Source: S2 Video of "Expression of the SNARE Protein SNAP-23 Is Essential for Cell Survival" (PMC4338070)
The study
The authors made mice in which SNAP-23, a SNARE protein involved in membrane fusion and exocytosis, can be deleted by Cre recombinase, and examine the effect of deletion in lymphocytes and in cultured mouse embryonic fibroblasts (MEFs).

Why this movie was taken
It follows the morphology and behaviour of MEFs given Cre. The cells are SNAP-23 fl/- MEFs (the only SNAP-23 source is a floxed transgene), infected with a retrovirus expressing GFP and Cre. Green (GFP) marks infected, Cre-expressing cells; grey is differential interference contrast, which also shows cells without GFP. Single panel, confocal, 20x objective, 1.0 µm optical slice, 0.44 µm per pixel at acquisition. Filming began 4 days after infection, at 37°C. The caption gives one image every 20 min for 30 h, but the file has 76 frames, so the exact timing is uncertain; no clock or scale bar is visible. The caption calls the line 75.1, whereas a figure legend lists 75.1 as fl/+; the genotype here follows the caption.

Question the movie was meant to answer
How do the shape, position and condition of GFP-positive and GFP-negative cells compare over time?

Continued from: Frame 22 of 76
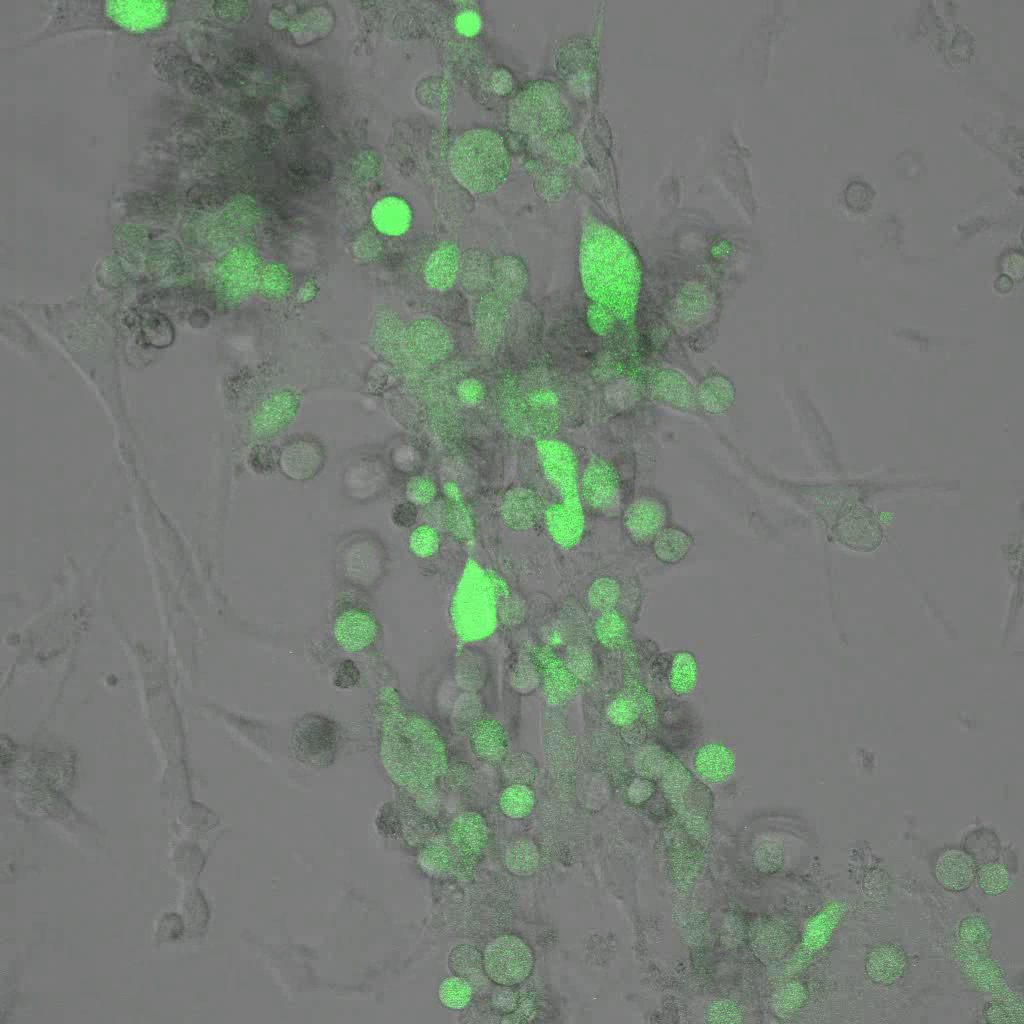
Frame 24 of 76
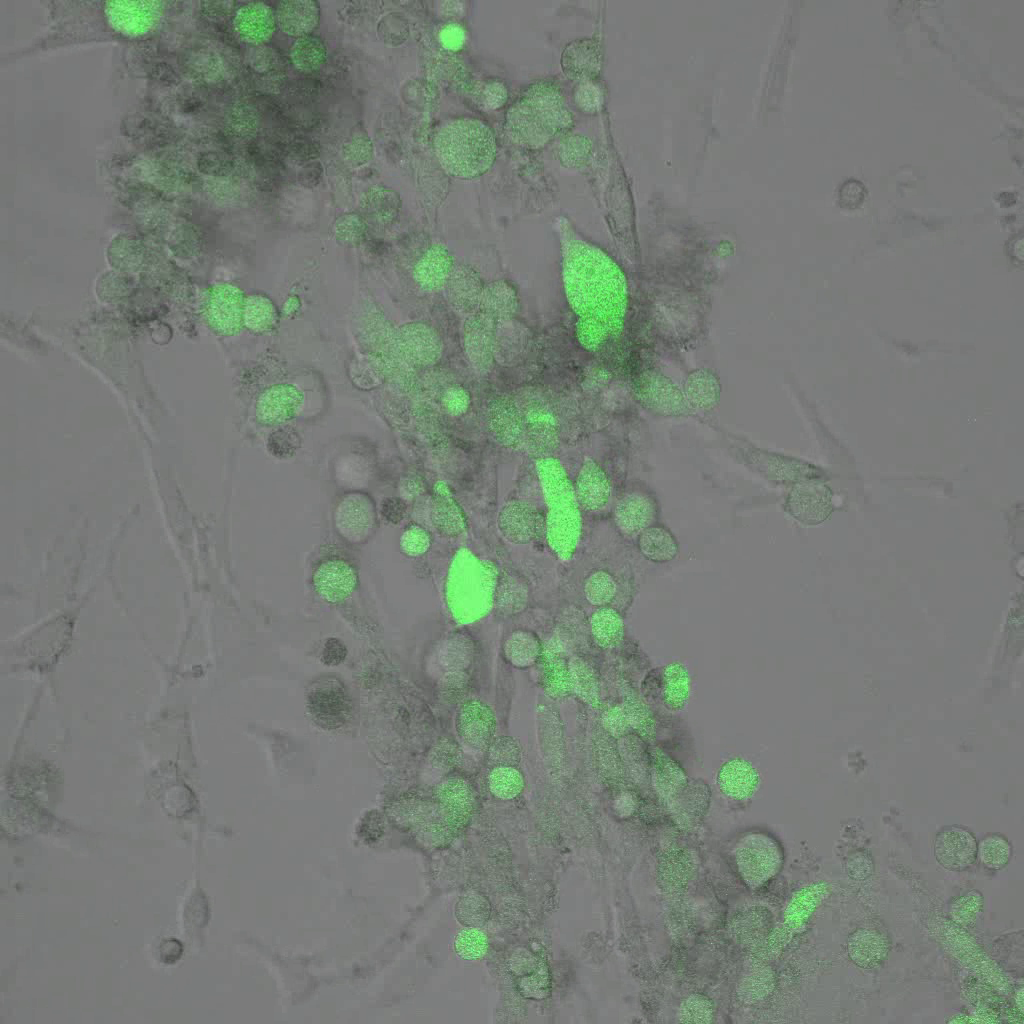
Rounding now leads to loss of cell integrity in some GFP-positive cells. The large cell at lower left, which withdrew its tail by frame 22, loses its GFP by frame 23 and leaves granular material in its place. The intensely fluorescent sphere beside the lifted aggregate dims by frame 24, with a faintly GFP-positive body still there. Failing membranes leaking GFP would explain both, whether from primary necrosis or late apoptosis. A large sphere at the bottom also disappears by frame 24, but detachment could account for that.

In the aggregate, GFP-positive spheres reappear in focus, supporting the earlier reading that lifting, rather than lysis, hid their signal.

Surviving cells keep contracting. The tethered, very bright central cell draws in its side protrusion and lower tail, while the bilobed cell nearby smooths into a spindle. Flat, low-GFP cells on both sides also retract, one leaving a compact body on a thin thread, so weakening attachment is not confined to brightly labelled cells.

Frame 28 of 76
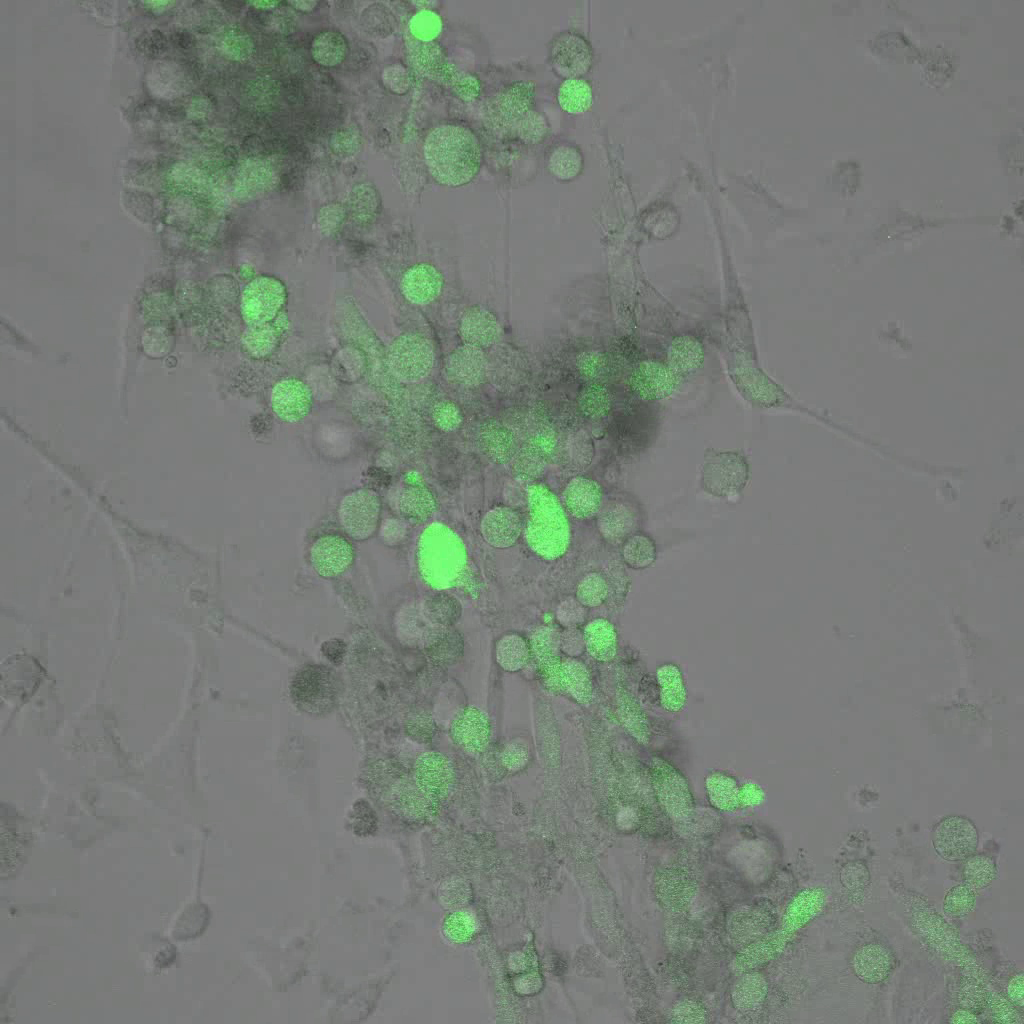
Rounding is spreading through the last elongated, strongly GFP-positive cells. The large ovoid near the knot withdraws its point by frame 25, and one frame later its bright body is gone, leaving a dark, blurred, granular mass with little GFP. It may have ruptured, but being pulled up into the knot would also explain this. The central, very bright cell draws close to the cell it was tethered to and keeps only a frayed tail on its opposite side, perhaps a last attachment. Its neighbour shortens from a spindle to a pear shape.

Some already rounded cells become lobed: by frame 28 the bright sphere at lower right has a second lobe, and the small group below the lifted aggregate is knobbly. Blebbing before apoptotic fragmentation is likely, without proving it.

In contrast, one of the two weakly GFP-positive cells on the right never rounds. Its partner, which drew in its processes earlier, stays a sphere, while this cell keeps a long process, moves off the sphere and by frame 27 carries long processes in two directions. Two touching cells with detectable GFP therefore differ in whether they can protrude, perhaps because SNAP-23 persists in one.

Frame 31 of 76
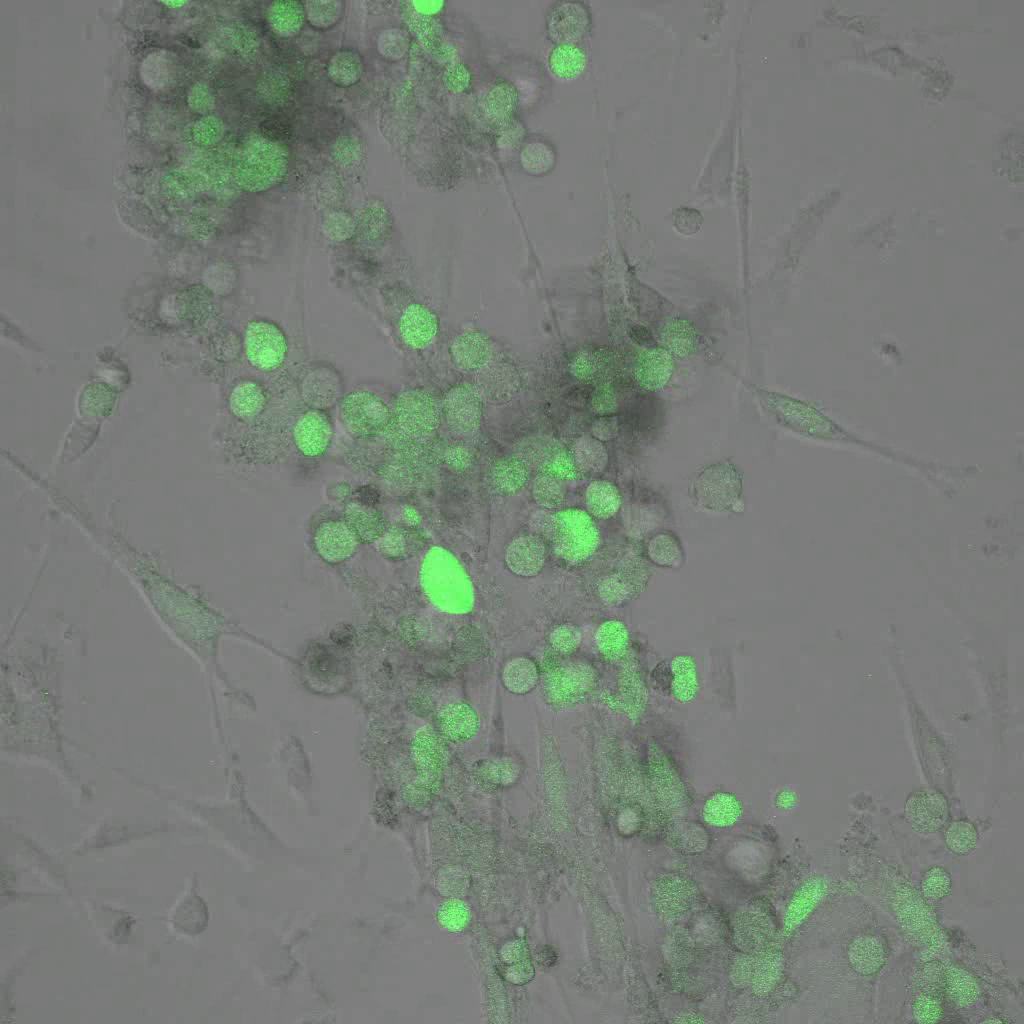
Rounded GFP-positive cells now reach two different ends: rupture and fragmentation. The large sphere near the top stays smooth through frame 29, then by frame 30 is a granular body almost without GFP. A remnant in the same area favours membrane failure and leakage over loss of focus. The bilobed sphere at lower right instead sheds its small lobe, which lies well apart by frame 31 while both pieces keep their GFP. This supports the blebbing I suspected earlier and suggests a sealed, apoptotic-like fragment.

Shape collapse continues more gradually in the centre. The brightest cell draws in its frayed tail and becomes a smooth ovoid, its neighbour rounds from a pear shape, and a dim elongated cell contracts into a sphere.

In contrast, the weakly GFP-positive cell on the right becomes a spindle and moves along its long process, and a similar cell on the left stays extended. Adhesion and traction therefore still work in some GFP-positive cells, probably because residual SNAP-23 varies or Cre has not deleted the transgene in all.

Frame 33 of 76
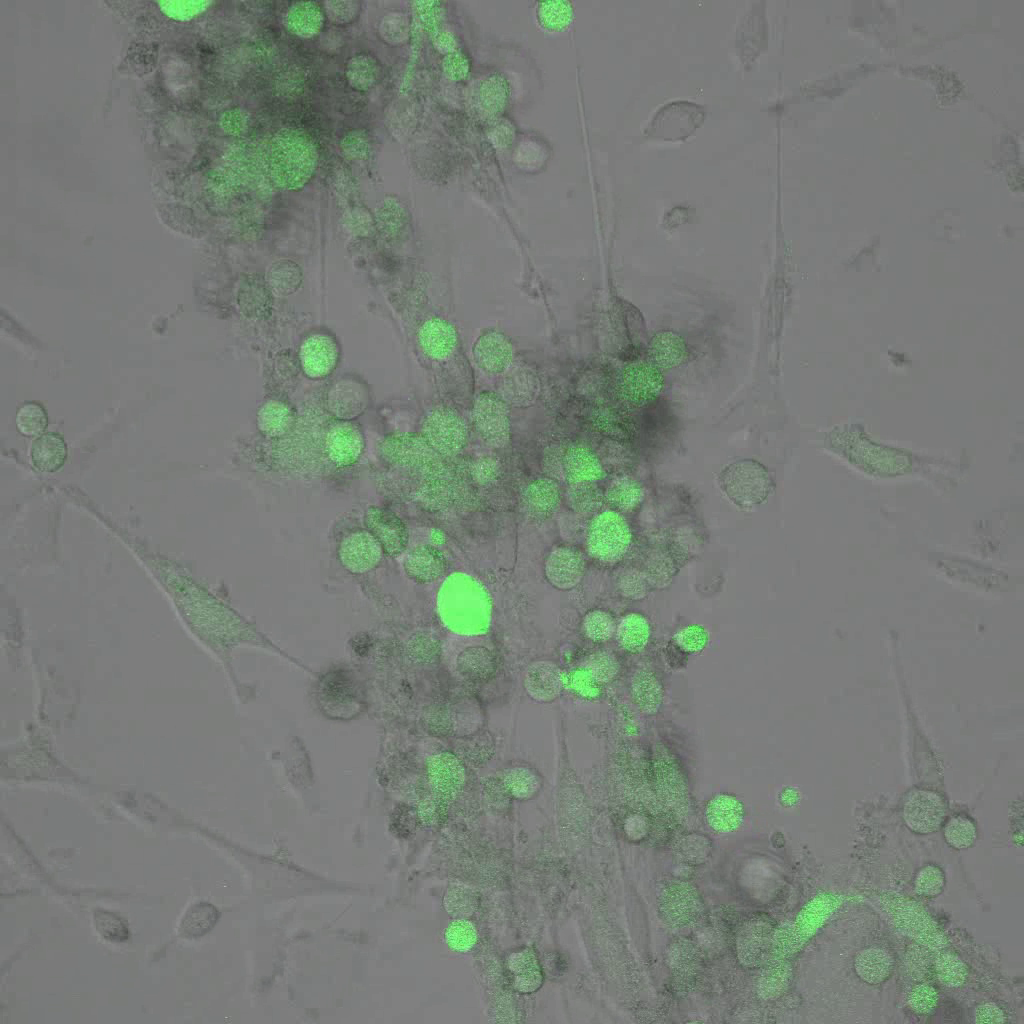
Tension is still redrawing the cell mass: its left side, carrying many GFP-positive spheres, moves toward the centre while lower-right cells and nearby debris barely shift. Surviving contractile cells probably pull the loosened ones along. The brightest central cell grows rounder, and the large bright cell to its right smooths from irregular to nearly spherical.

Below the mass's centre, one GFP-positive sphere loses its signal by frame 32, with a grey outline left behind, another probable rupture. Nearby, an intensely fluorescent, jagged body appears by frame 33 within a cluster, perhaps a condensing, fragmenting cell.

At the left margin, two weakly GFP-positive cells jump along their tail by frame 32 and end as adjacent spheres, as if recoiling toward a remaining anchor.

The migrating, weakly GFP-positive cell on the right now drops its long rear process and becomes blunt. That may be ordinary tail release or early rounding. Flat GFP-negative cells at lower left keep long processes.

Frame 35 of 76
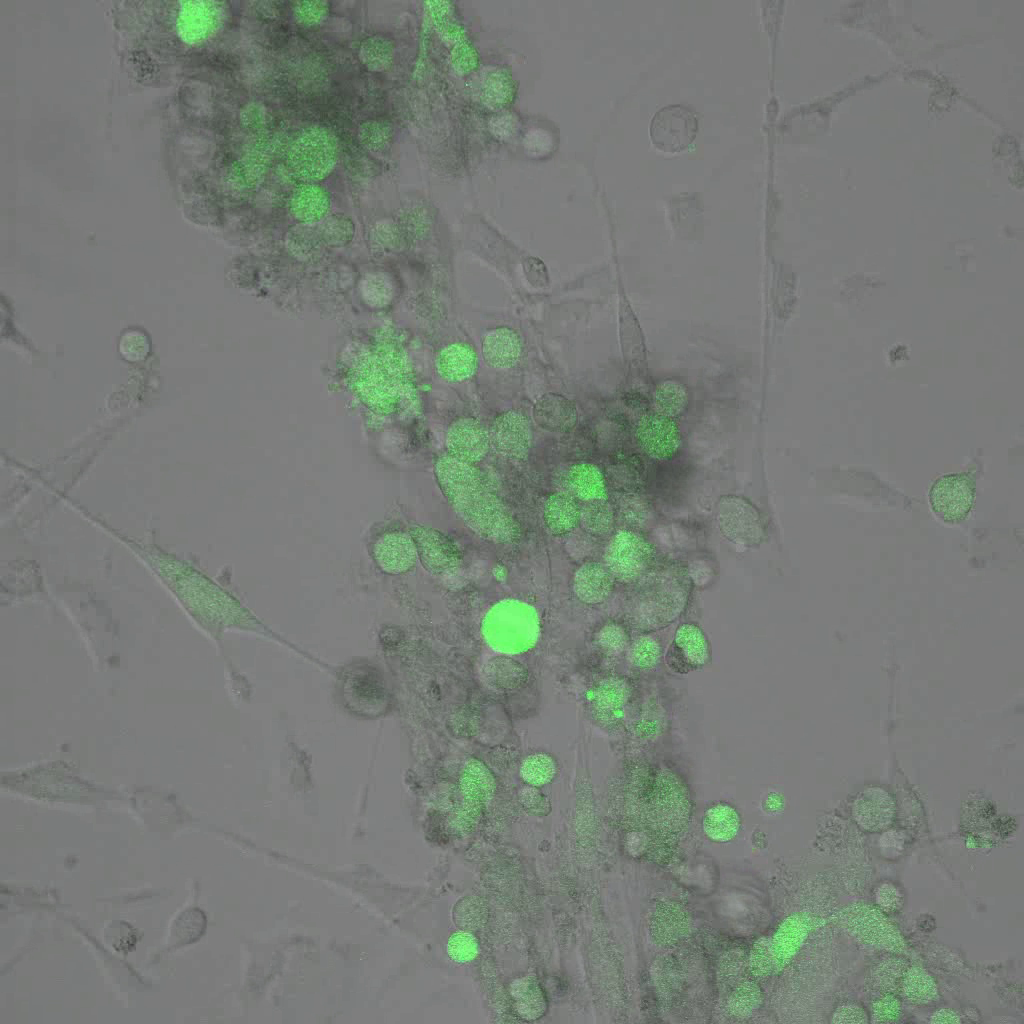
Cortical contraction finishes rounding cells that still had a front and rear. The weakly GFP-positive cell on the right shortens to an oval by frame 34 and a sphere by frame 35, keeping only a small tip. Its dropped tail now looks like early rounding rather than ordinary release, so apparently healthy migration did not last. The brightest central cell also becomes almost perfectly spherical.

The cluster on the mass's left edge holds its place through frame 34, then jumps toward the upper aggregate and becomes a ragged, knobbly body. Probably a contact gave way and its cells recoiled, while the many buds suggest apoptotic blebbing. The jagged, intense body below breaks down to specks on a neighbouring sphere, supporting fragmentation.

Rounding again includes a cell without detectable GFP: the flat spindle at upper right becomes a sphere. Mitosis, stress or undetected infection could explain this. The spindle cell at left stays spread, so the failure remains asynchronous.

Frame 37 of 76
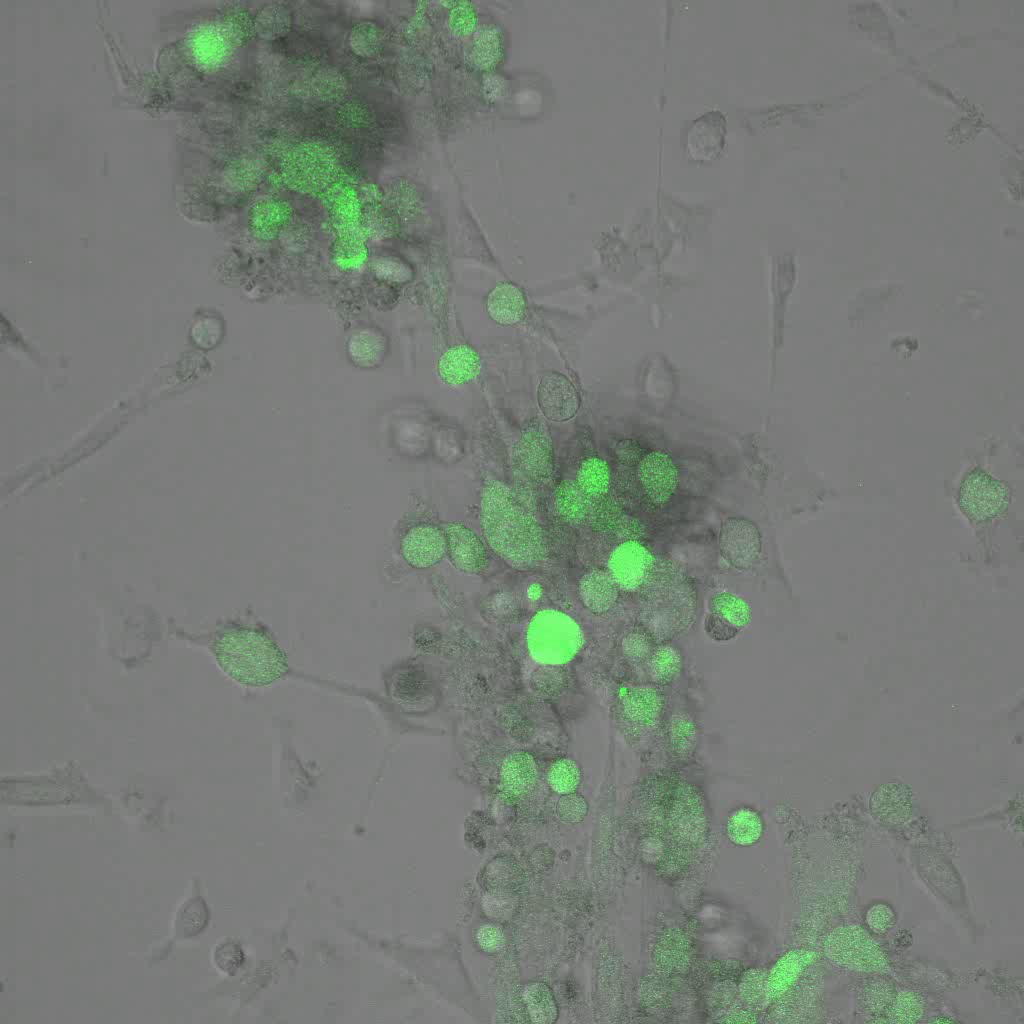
A cell without detectable GFP appears to divide, while a spread GFP-positive one fails to hold its shape. The spindle at upper right that rounded by frame 35 becomes two smaller, touching bodies in frame 36, and by frame 37 one is plainly visible, with an irregular outline, perhaps starting to re-spread. That rounding is therefore better read as mitotic than as part of the collapse, and it suggests the medium still supports proliferation.

In contrast, the weakly GFP-positive spindle at left, until now stably spread, loses its long outer process within one frame and becomes a fringed oval. The fringe resembles retraction fibres, so residual adhesions probably persist as the cortex contracts. Its inner process still tethers it to a dark sphere, and no division follows so far.

The knobbly cluster leaves its place by frame 36, when a similar mass joins the upper aggregate; by frame 37 this is drawn into a beaded string, consistent with recoil and continuing fragmentation.

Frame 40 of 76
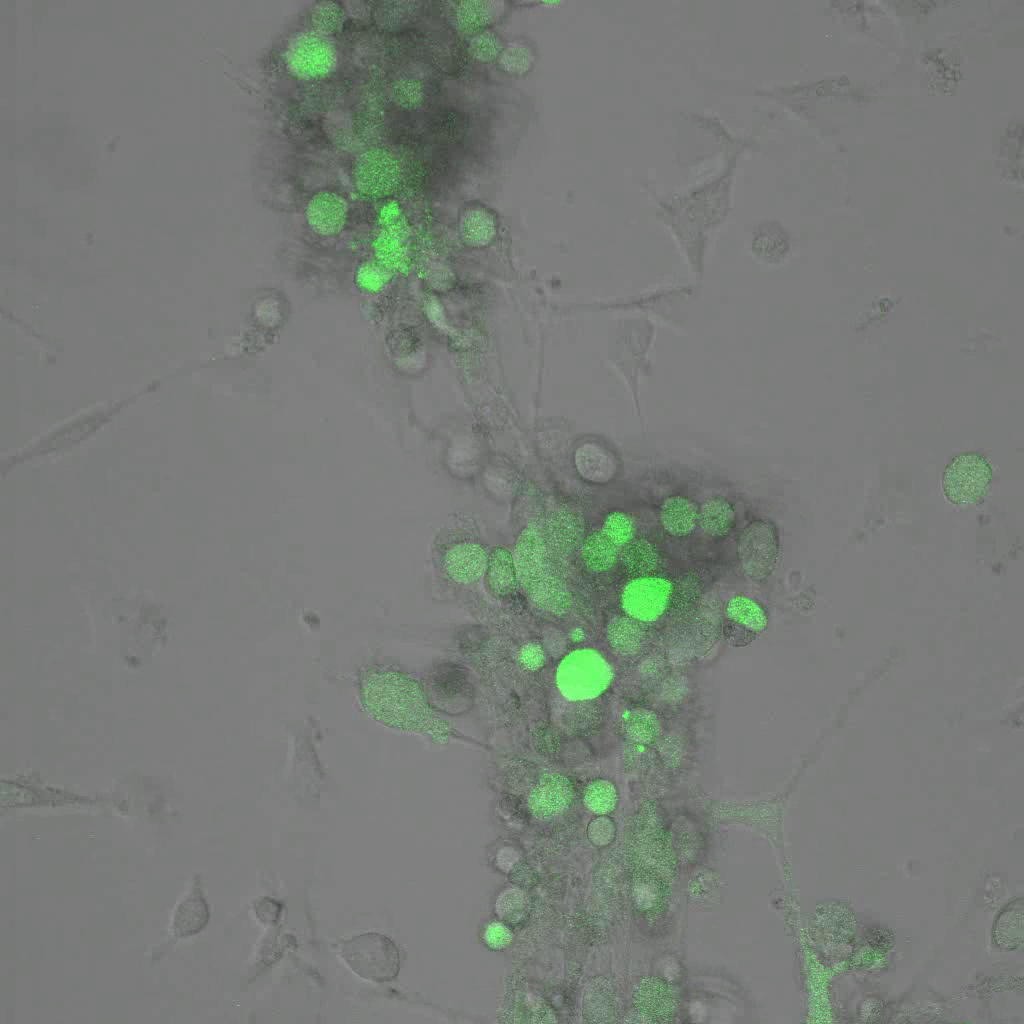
Contraction stretches the link between the two masses rather than pulling them in opposite directions. The upper aggregate swings about 30 µm inward and compacts. The centre moves the same way by less than half as much, while sliding about 17 µm away along the length of the mass, so the gap widens; debris nearby barely moves. A GFP-positive sphere recoils to the aggregate and a grey sphere once joined to it by a thread follows the centre. A bright sphere bridging the gap loses its GFP by frame 39; granular material nearby suggests rupture.

The fringed cell on the left glides beside the dark sphere as its inner process shortens, becoming a teardrop. Still no division follows, so tension-driven recoil fits better than mitosis. The right-hand cell withdraws its last tip and becomes smooth.

At lower right, a broad GFP-positive sheet narrows into branching strands by frame 39, probably as its edges collapse between surviving anchors; the longest arm might be new protrusion.

The apparent division at upper right becomes less certain. By frame 38 the two bodies give way to a single sphere about 20 µm wide, nearly as wide as before they formed. Either the bodies rejoined because cytokinesis failed, or one hides the other. By frame 39 the sphere is gone and flat cells become distinct nearby, possibly through re-spreading.

